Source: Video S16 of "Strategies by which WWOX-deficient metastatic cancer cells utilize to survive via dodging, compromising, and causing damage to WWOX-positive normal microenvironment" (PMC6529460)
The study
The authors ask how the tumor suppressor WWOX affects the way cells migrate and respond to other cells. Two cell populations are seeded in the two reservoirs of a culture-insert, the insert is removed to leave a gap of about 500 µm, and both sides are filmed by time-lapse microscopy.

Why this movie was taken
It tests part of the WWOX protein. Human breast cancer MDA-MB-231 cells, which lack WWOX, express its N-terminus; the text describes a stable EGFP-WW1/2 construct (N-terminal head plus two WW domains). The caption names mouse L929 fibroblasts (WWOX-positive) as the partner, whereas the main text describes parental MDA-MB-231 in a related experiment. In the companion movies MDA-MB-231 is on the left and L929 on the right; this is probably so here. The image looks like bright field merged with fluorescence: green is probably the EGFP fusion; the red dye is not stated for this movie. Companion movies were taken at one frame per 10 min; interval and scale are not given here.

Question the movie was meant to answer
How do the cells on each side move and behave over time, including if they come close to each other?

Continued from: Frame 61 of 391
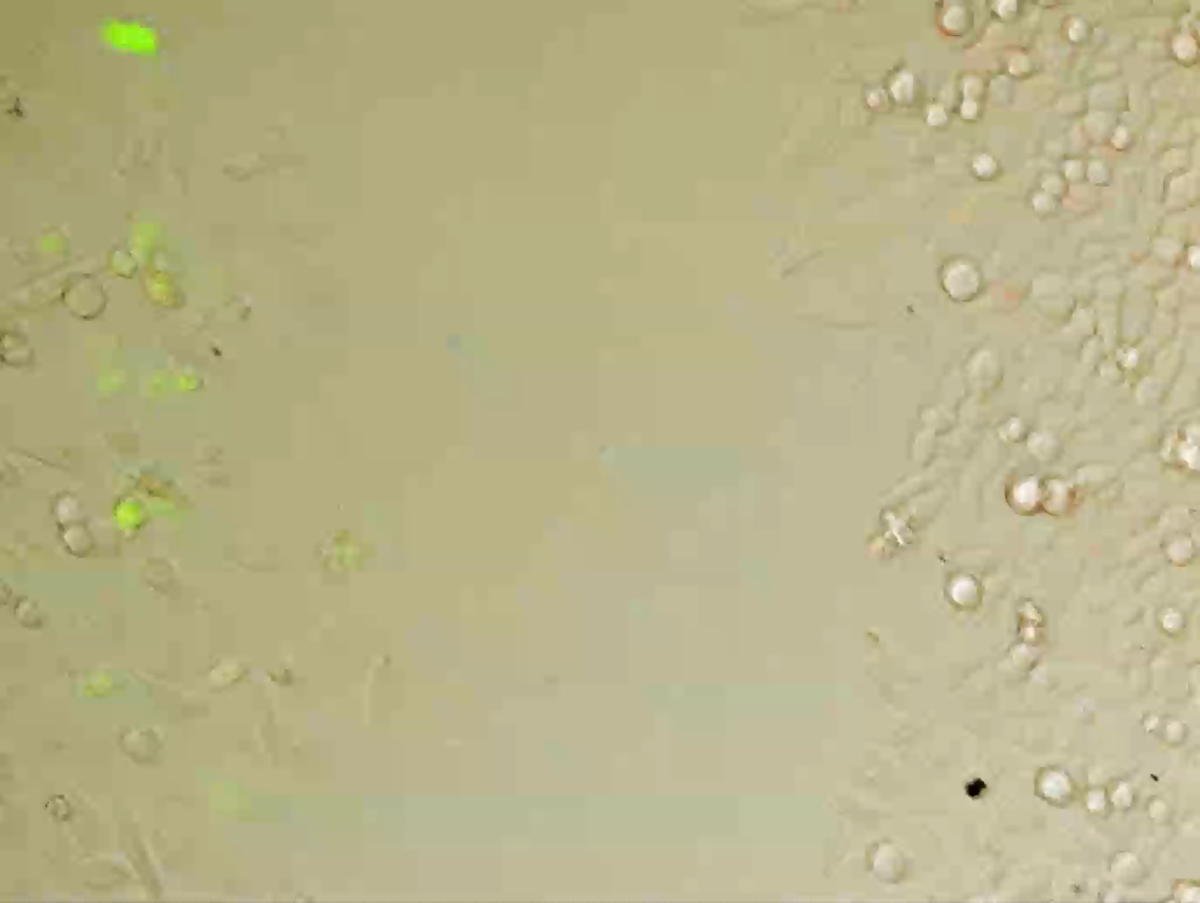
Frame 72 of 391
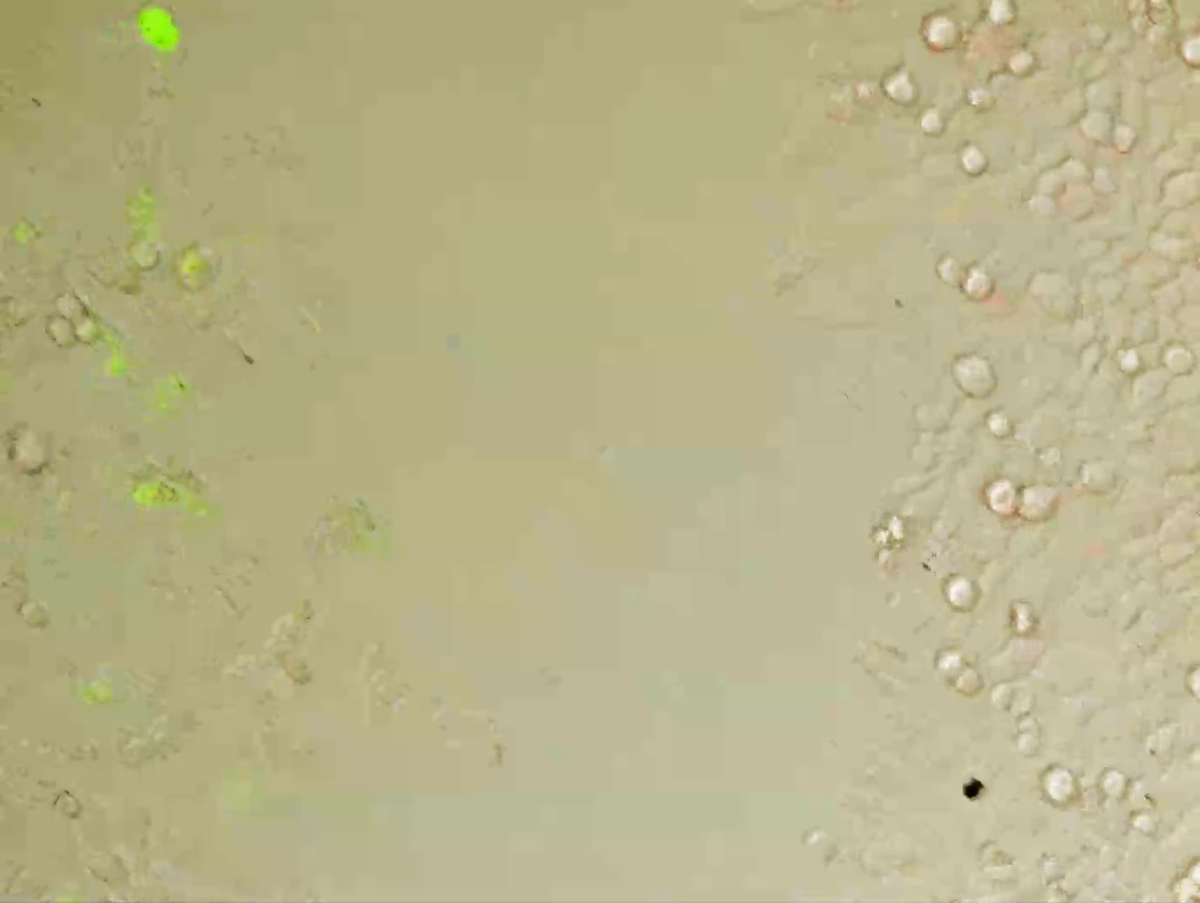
The cancer-cell side, probably MDA-MB-231, now shows its clearest forward exploration so far, though only in individual cells. Low on that side, flat unlabelled cells push into the gap, and one small, compact body travels well ahead of them; the line trailing behind it is probably a compression remnant, so it is not evidence for a long protrusion. The multi-lobed, weakly EGFP-positive leader keeps moving forward by about a cell width, with its granular neighbour alongside. A bright, round EGFP cell holds its shape, then flattens late in the interval, so the WWOX fragment does not block its respreading. The brightest EGFP cell rounds up and edges gapward. Behind them, a large unlabelled sphere gives way to a cluster of about three small cells, either a division beside a neighbour or an abnormal, multipolar one.

The dense sheet, probably L929, still mainly divides: the big sphere near its edge splits into a pair, and another cell rounds up and divides within a few frames. One long-rounded cell still does neither, arguing against ordinary mitosis there. The main margin barely advances, and no contact occurs.

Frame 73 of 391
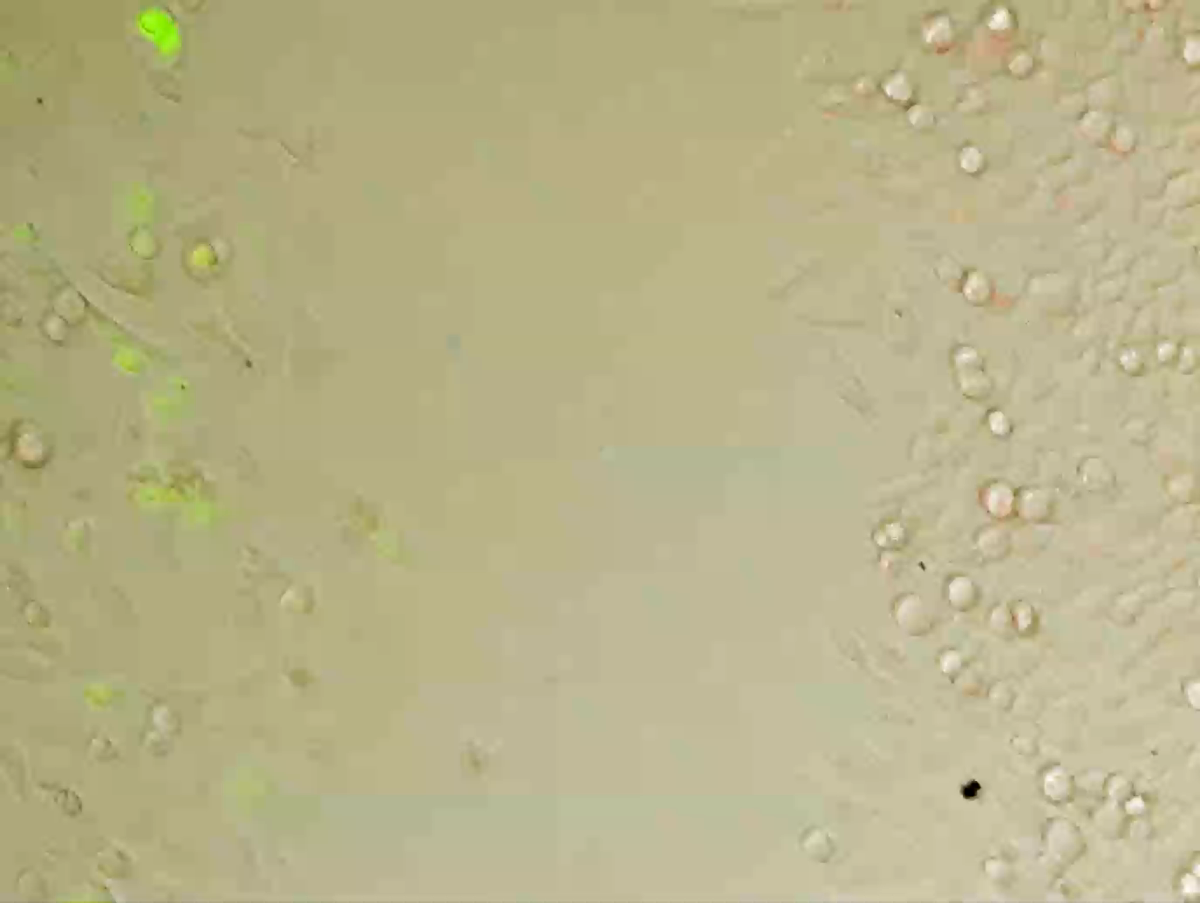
Both populations are mostly in local turnover, but the cancer side's forward exploration holds up. The foremost small, compact body low on the probable MDA-MB-231 side is still there, well ahead of its neighbours; only the thin line behind it has gone with this frame's image refresh, as expected if that line was a compression remnant. A flat cell behind it is now a round one. The weakly EGFP-positive leader looks narrower but keeps the ground it gained.

Farther back, a long, tapered cell lies along EGFP-positive neighbours, so stretched, adherent cells coexist with rounded ones. The presumed three-cell product beside it is now two round cells, which weakens the multipolar-division reading and favours an ordinary pair next to a neighbour. An EGFP cell near the edge is round, with an unlabelled round cell against it.

In the dense sheet, probably L929, a large oval cell is now two touching bodies, consistent with division, and another large sphere appears at the margin, perhaps entering mitosis. Thin processes fan from the edge, but the gap stays wide and contact-free.

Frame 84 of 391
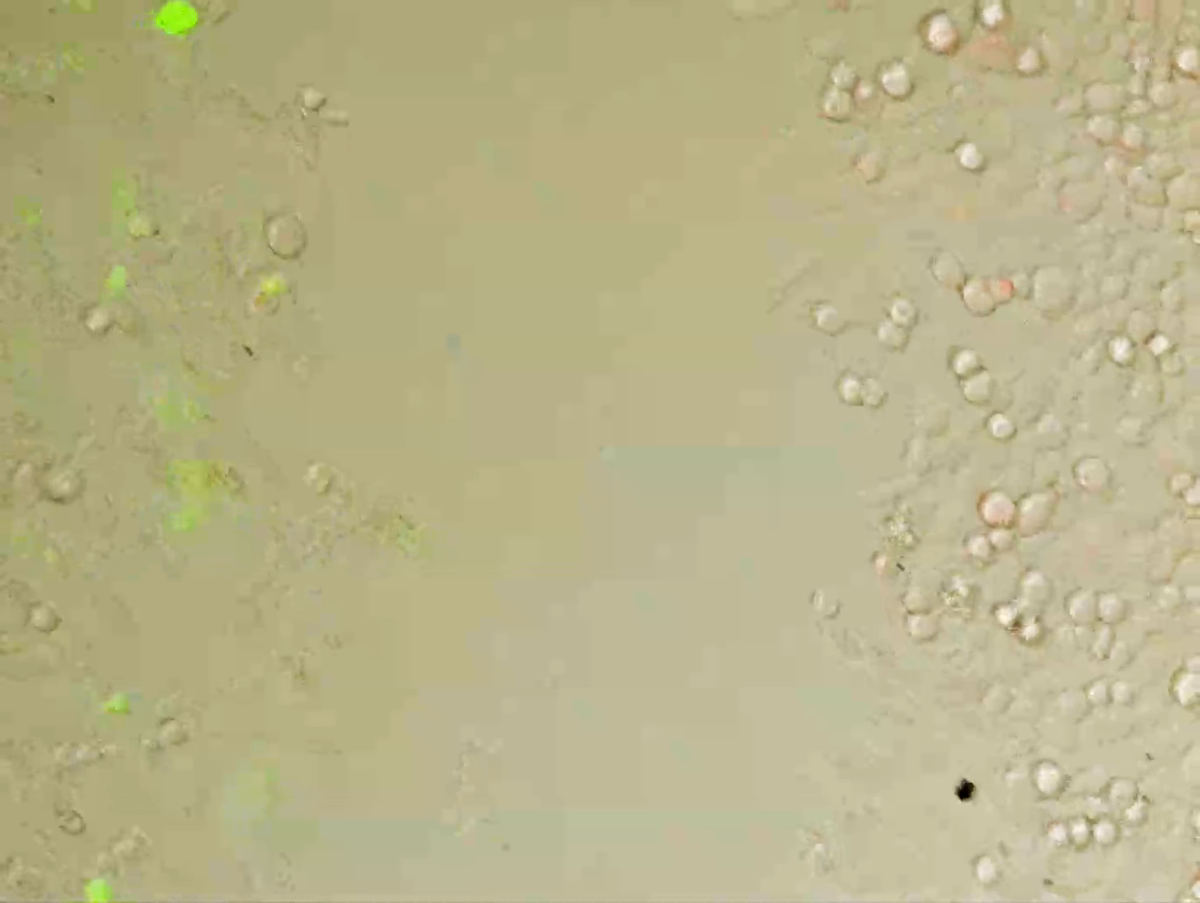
The dense sheet, probably L929, keeps spending its edge cells on division. Two of the long, gap-facing margin cells lose their processes, round up and each become a touching pair within this interval, the clearest sequence yet of mitotic rounding interrupting migration. The large margin sphere I suspected of entering mitosis also becomes a pair. Two other smooth, round cells nearby instead break into clustered blebs and stay irregular, favouring apoptosis-like death, so cells are lost beside newborn ones and the margin gains only a little ground.

Opposite, probable MDA-MB-231 cells move individually, and some now make steady progress. The weakly EGFP-positive leader and its granular neighbour advance by about another cell width, and the small compact body low on that side also moves farther ahead. The round edge EGFP cell becomes irregular and creeps gapward, while a large unlabelled sphere appears beside it late, probably a neighbour rounding for mitosis. A farther-back EGFP cell slides rearward along the long, tapered cell as that cell becomes hard to see; whether the two are linked is unclear. Behind the leader, a round cell flattens. The populations remain far from contact.

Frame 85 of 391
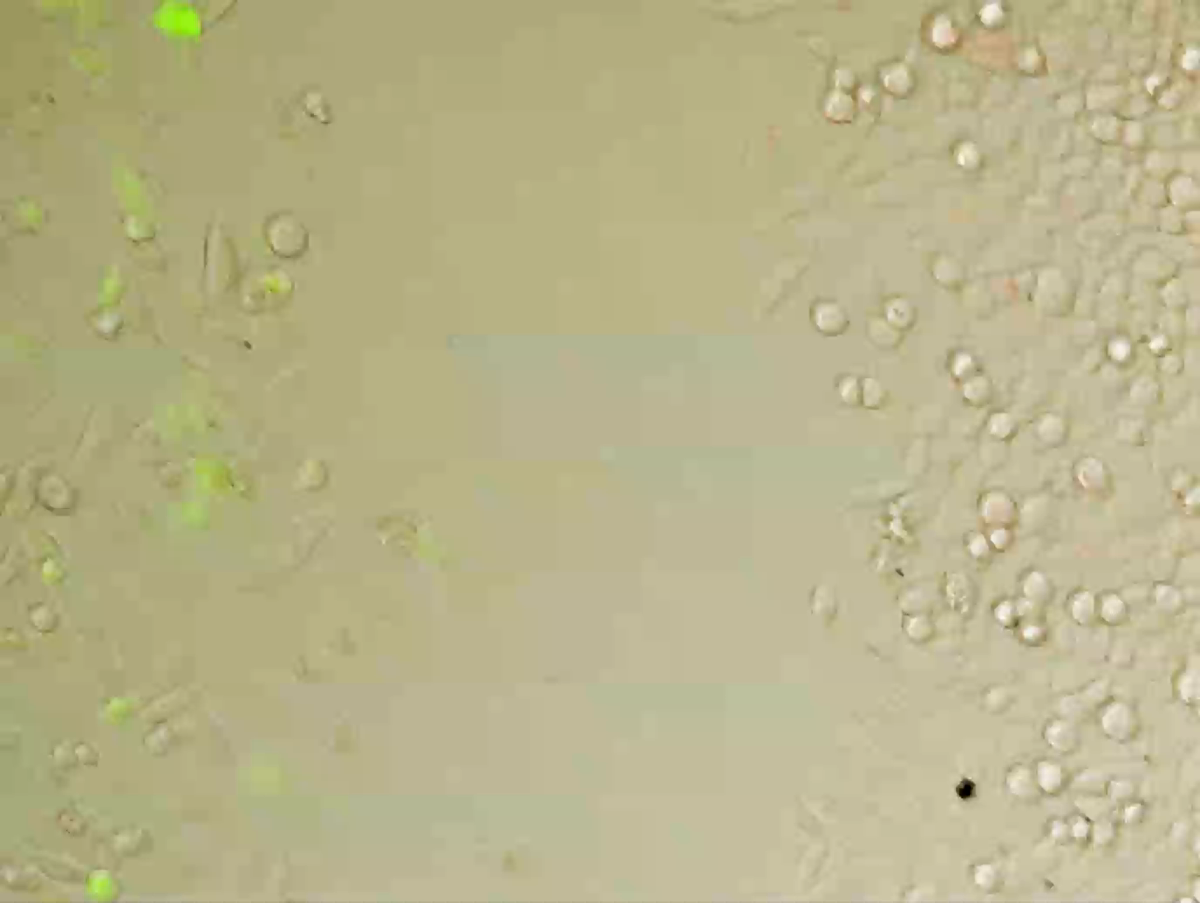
Both populations are still mostly in local turnover, yet their slow gains have added up: the gap is now about two-thirds of its starting width, with the cancer side having contributed somewhat more than the sheet. The image refresh clarifies what built up earlier. In the dense sheet, probably L929, the two margin pairs persist as touching round cells, supporting division. A nearby margin cell is now a larger, smooth sphere and two more stand out deeper in the sheet, perhaps rounding for mitosis. One blebbed cell remains in pieces, consistent with death, but the other is a granular, outlined oval, so its death is less certain than I wrote.

Opposite, the sphere beside the edge EGFP cell is smooth and undivided, still compatible with mitosis. The EGFP cell touches a weak or unlabelled body, so part of its apparent creep may reflect that neighbour. A tapered, adherent cell lies just behind. The weakly EGFP-positive leader and, lower down, the small compact body remain the foremost cells, still discernible after the refresh, so the forward exploration is real though individual. No contact occurs.

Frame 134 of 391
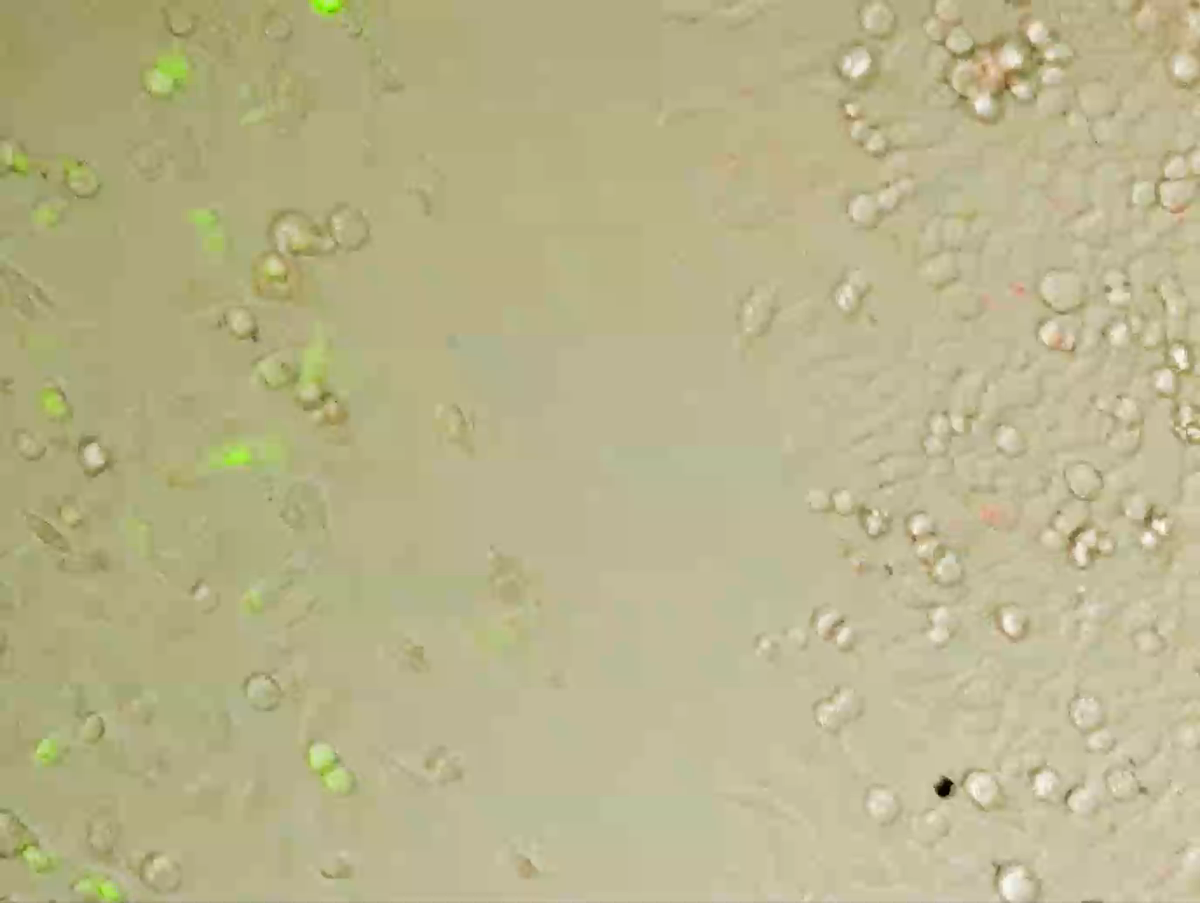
The probable MDA-MB-231 cells continue their individual advance, which is now substantial. The weakly EGFP-positive leader and its granular neighbour creep steadily into the gap for most of the interval and slow only near its end, and a bright EGFP cell at the field's edge also shifts gapward. Thus cells carrying the WWOX fragment can migrate. An unlabelled cell stretches far forward, then becomes compact, consistent with actin-driven extension followed by rear retraction. Another EGFP cell, flat and dim for most of the interval, ends as a bright, touching round pair, probably daughters; rounding concentrates the fluorescence. The sphere beside the edge EGFP cell persists until late, then gives way to a lobed cell and a round one. That delay suggests prolonged or abnormal division, so my expectation of ordinary mitosis is weaker.

Opposite, round cells in the dense sheet, probably L929, become scarcer as cells flatten, then accumulate again, consistent with continuing division. A dye-marked cell becomes an irregular mass ringed by round cells, perhaps dying. Thin margin cells keep moving forward, so the gap narrows from both sides to roughly 40% of its starting width, without contact.

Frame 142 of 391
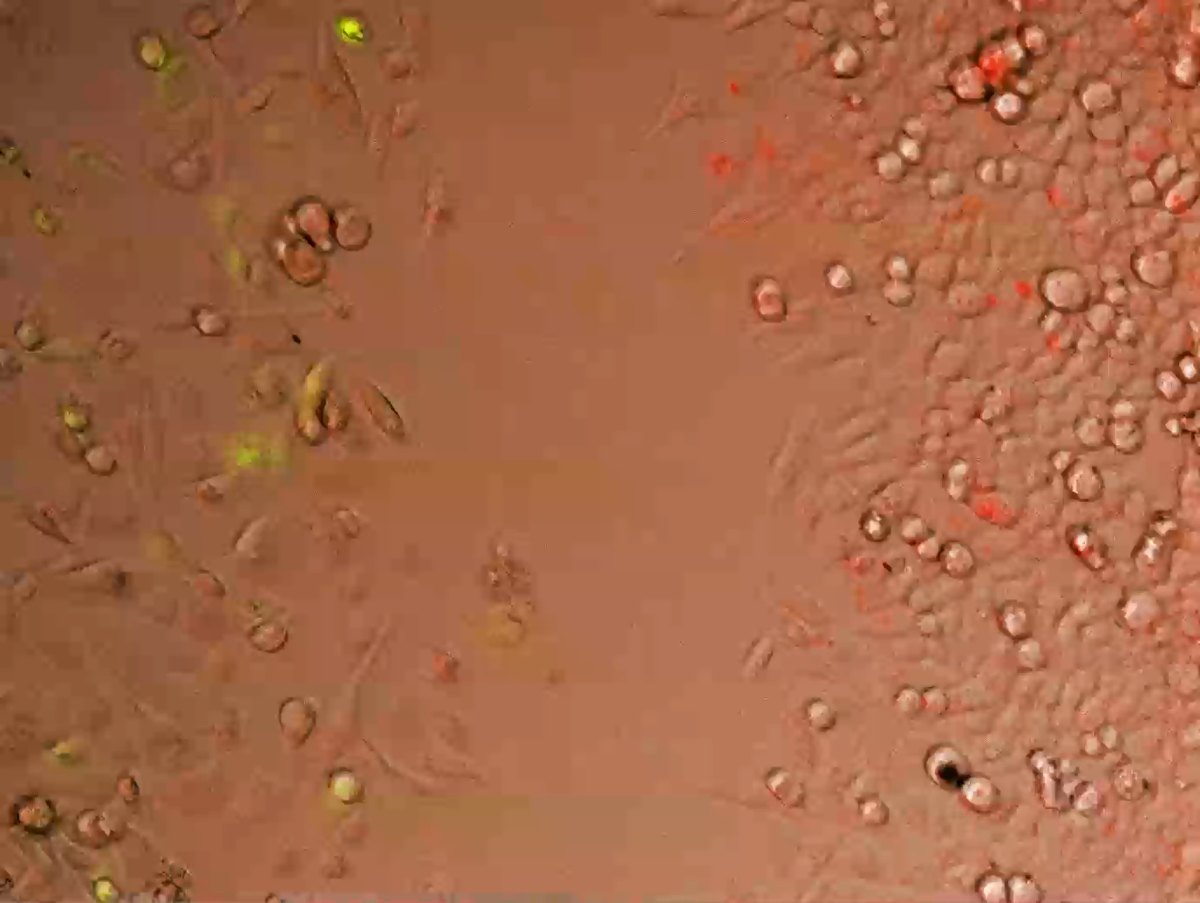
Both populations continue local turnover, and the advance I described from the cancer side has stalled: the weakly EGFP-positive leader and its unlabelled neighbour hold almost the same place. The low EGFP pair, probably daughters, becomes one bright round cell above a dim, flatter body, so one sibling may be respreading first. The brightest EGFP cell draws in its tail, but the lobed cell in the edge cluster rounds up instead of settling. It now sits tightly against two other round cells, which weakens my reading of a completed division there. A tapered cell just ahead and a flat cell with long processes lower down show that others remain adherent and polarized.

In the dense sheet, probably L929, a large sphere divides into a pair and an outlying margin cell rounds, perhaps for mitosis, while another breaks into blebs, consistent with death.

The final rise in dye signal also covers the empty gap, so it reflects imaging or image refresh, not cellular uptake; it also makes EGFP look dimmer. No contact occurs.

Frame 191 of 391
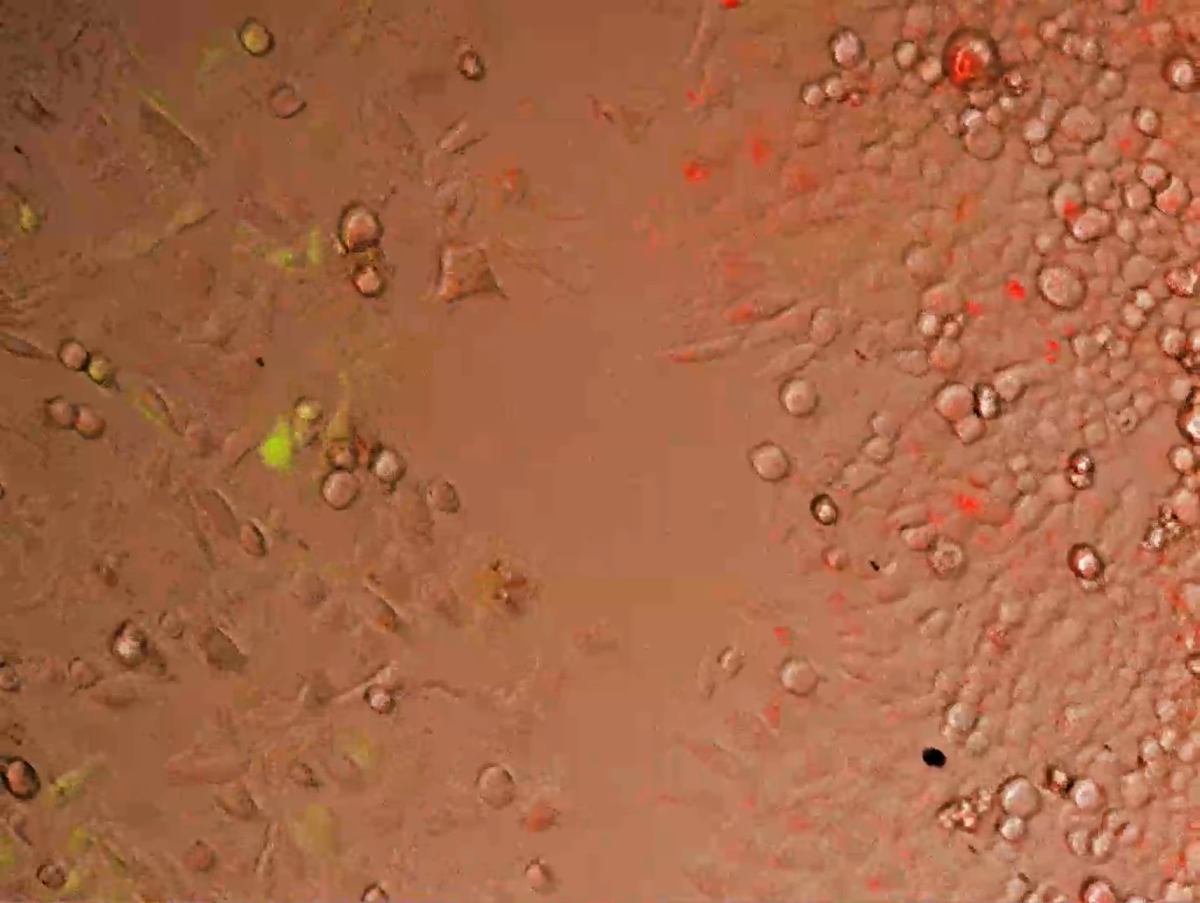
Both populations now advance, and the gap narrows mainly along its upper and lower parts, to perhaps one or two cell lengths, without clear contact. In the dense sheet, probably L929, flat elongated margin cells, some dye-marked, extend gapward between clusters of cells that stay round, so spreading now adds real ground despite continued turnover.

Opposite, unlabelled, probably MDA-MB-231 cells migrate farthest. High in the gap, some stretch well ahead midway through the interval, then the foremost becomes faint while a broad, angular cell settles behind. This fits extension and partial retraction; avoidance cannot be inferred without contact. Two unlabelled spheres behind the front divide, and one pair soon flattens out of view.

EGFP cells behave unevenly. One round cell shifts gapward and becomes a fluorescent pair, only one staying bright; the low bright cell flattens and dims as it respreads, while the strongest remaining cell rounds almost in place. The weakly EGFP-positive leader stays put, lobed and granular, so its earlier advance was not sustained.

